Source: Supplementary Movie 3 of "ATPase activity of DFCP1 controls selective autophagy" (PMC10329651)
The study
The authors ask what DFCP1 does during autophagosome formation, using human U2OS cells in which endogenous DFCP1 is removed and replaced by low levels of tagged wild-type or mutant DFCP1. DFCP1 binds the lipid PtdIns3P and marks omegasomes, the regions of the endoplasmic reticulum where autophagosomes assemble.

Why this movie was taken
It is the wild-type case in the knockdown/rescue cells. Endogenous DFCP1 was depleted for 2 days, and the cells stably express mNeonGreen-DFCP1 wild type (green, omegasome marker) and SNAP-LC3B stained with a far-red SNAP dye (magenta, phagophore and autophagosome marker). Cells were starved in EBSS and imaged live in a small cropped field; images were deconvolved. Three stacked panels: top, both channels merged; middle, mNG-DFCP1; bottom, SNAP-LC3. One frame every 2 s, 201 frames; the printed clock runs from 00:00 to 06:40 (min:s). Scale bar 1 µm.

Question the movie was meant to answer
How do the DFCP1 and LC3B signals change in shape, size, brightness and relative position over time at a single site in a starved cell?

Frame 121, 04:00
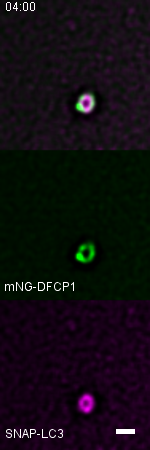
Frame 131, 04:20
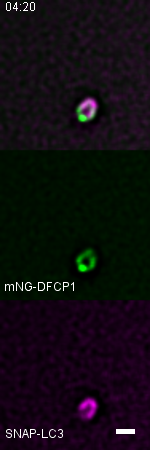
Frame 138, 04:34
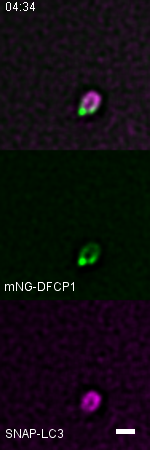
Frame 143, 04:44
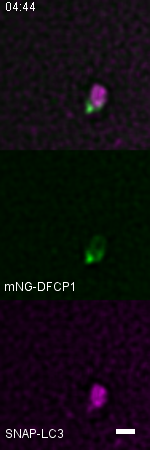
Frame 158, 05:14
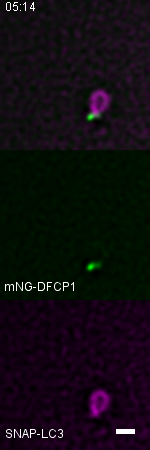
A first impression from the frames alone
LC3 membrane seems to gain area after DFCP1 retreats, with no extra LC3. Seen: a hollow LC3 outline about 1 µm across at 04:00 becomes a rod about 3 µm long by 06:40. By the notes, projected area nearly doubles while total LC3 stays flat or falls, and the wall looks dimmer. Established: lipid bilayers stretch by only a few percent. Inference: if the 04:00 body were a sealed 1 µm sphere, its area (about 3.1 µm²) would allow a 3 µm tube only about 0.33 µm wide. The rod looks wider than that, and paired walls are hinted at 06:36. The body may have been an unsealed cup that opened out, may have received LC3-poor lipid after the main DFCP1 phase, or may already have been elongated along the optical axis. The first two would mean membrane remodelling or growth outlasts the omegasome.

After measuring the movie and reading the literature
Autophagosome outline grows while its LC3 stays level
In two of four LC3 events examined, the LC3-marked body kept enlarging as the omegasome marker shrank beside it while its total LC3 stayed about level, so LC3 was thinned out over what is probably, but not provably, more membrane.

No depth data or closure marker exists, so true membrane gain cannot be proved. What can be measured supports the observation: in two of four LC3 events the outline enlarges while total LC3 stays about level.

In this movie, from 04:00 to 06:40, projected area rises from 0.90 to 2.05 µm², length from 1.2 to 2.8 µm, and brightness falls nearly threefold. Total LC3 is not flat throughout: it rises about a fifth until 04:46, then changes by about 3% while area grows about 55%. A larger measuring circle is noisier and confirms flatness only within about 12%. The K193A mutant in Movie 4 behaves alike: level LC3, half-max area nearly doubling. The other wild-type event is spoiled by clipping and a neighbour, and T189A shrinks and fades instead.

The first reader's geometry needs correcting. The 04:00 body is smaller than a 1 µm sphere and still ringed by DFCP1. Simple shell models put membrane area at about 1.3-1.9 µm² around then and 3.7-5.1 µm² at the end; trust the ratio more than the values.

The serious rival is viewing angle. A long body seen end-on would mimic the first image closely if the microscope gave no optical sectioning. It does not account for everything. By 05:06-05:18 DFCP1 is a thin bar at the pole and the body lies side-on, yet area still rises 1.46-fold and brightness drops 39%. The body is also 1.2 µm wide shortly before becoming a rod. An additional test, whether LC3 projects when the ring looks foreshortened, gave no sign of hidden length but is weak. The sudden rod at frame 189 is straightening or turning, not growth.

The likeliest biology is ordinary: a phagophore still attached to its shrinking omegasome keeps expanding or opening. The paper says so and draws it. Its Supplementary Fig. S5a shows another LC3B body elongating and paling as WIPI2 fades, then DFCP1. Since WIPI2 supports LC3 conjugation, its departure could explain the plateau; that is inference, as WIPI2 was not imaged here.

Elongated cups are known, and one CLEM study finds them elongated already at the large-ring stage, which counts against late growth. What remains new is small: the measured level of LC3B against rising outline, in one wild-type and one mutant event. Growth overlaps DFCP1 collapse and does not clearly outlast it. Volumetric imaging with closure, WIPI2 and lysosome markers would settle it.

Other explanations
(1) Viewing angle: an already long body end-on at 121 tilting into the plane (about 20%). For: without optical sectioning my simulated end-on rod gives area 0.97, length 1.18, brightness 140 and constant total, close to 0.90, 1.23, 177. Against: 0.7-1.2 µm sectioning would leave 36-53% of the final total, versus 81% seen; a 0.6 µm rod cannot give the 1.17 µm minor axis at 183-187; side-view test above. It probably explains part of the gain before frame 150. (2) Fusion with LC3-poor lysosome or endosome membrane (about 10%): gain is smooth and starts while DFCP1 is bright; no lysosome marker, so untested. (3) Sealed vesicle changing shape at constant area (about 3%): fitted area rises too much. (4) Threshold, blur or display artefact (about 2%): a fixed threshold would shrink a dimming object, and several measures agree. Opening of an unsealed cup versus added lipid cannot be separated here and both sit in the main explanation.

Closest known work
Nearest: the source, PMC10329651 (opened): says, draws and shows growth and elongation during constriction; does not measure LC3 total against size. PMC10762205 (opened): over 100 EM phagophores plus live GFP-LC3; cups elongate before closing; no DFCP1 timing or LC3 total. PMC9562894 (opened): CLEM finds elongated, closed or nearly closed phagophores already at the large-omegasome stage, against late growth and for hidden length. PMC12013414 (opened): with closure blocked in U-2 OS, expansion depends mainly on GABARAPs, not LC3s; static. PMC11555699 (opened, review): lipid routes. PMC10148235 (abstract only): yeast autophagosome size poorly tracks Atg2 number. Left as new: level LC3B total with rising outline, measured in 2 events.

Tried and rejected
Sealed 1 µm sphere becoming a rod: the start is smaller and still ringed by DFCP1. 'Growth outlasts the omegasome': most gain occurs while a DFCP1 dot remains; after about frame 190 area rises only about 5%. Older LC3 body in the field (frames 1-22): area 1.7-2.0 µm², total 34-39k, brightness 71-84, like the endpoint and never compact and bright; measured in the merged panel, whose scaling I could not verify. Ring foreshortening against LC3 offset: r=-0.14, no support for a hidden long pocket but a weak test. Automated tracks in Movies 1 and 2 jumped at times and Movie 2 saturates: qualitative only. An earlier coarse K193A track was noisy and was replaced by a check. Bleaching could not be measured: background falls 22 to 19-20, offset unknown.

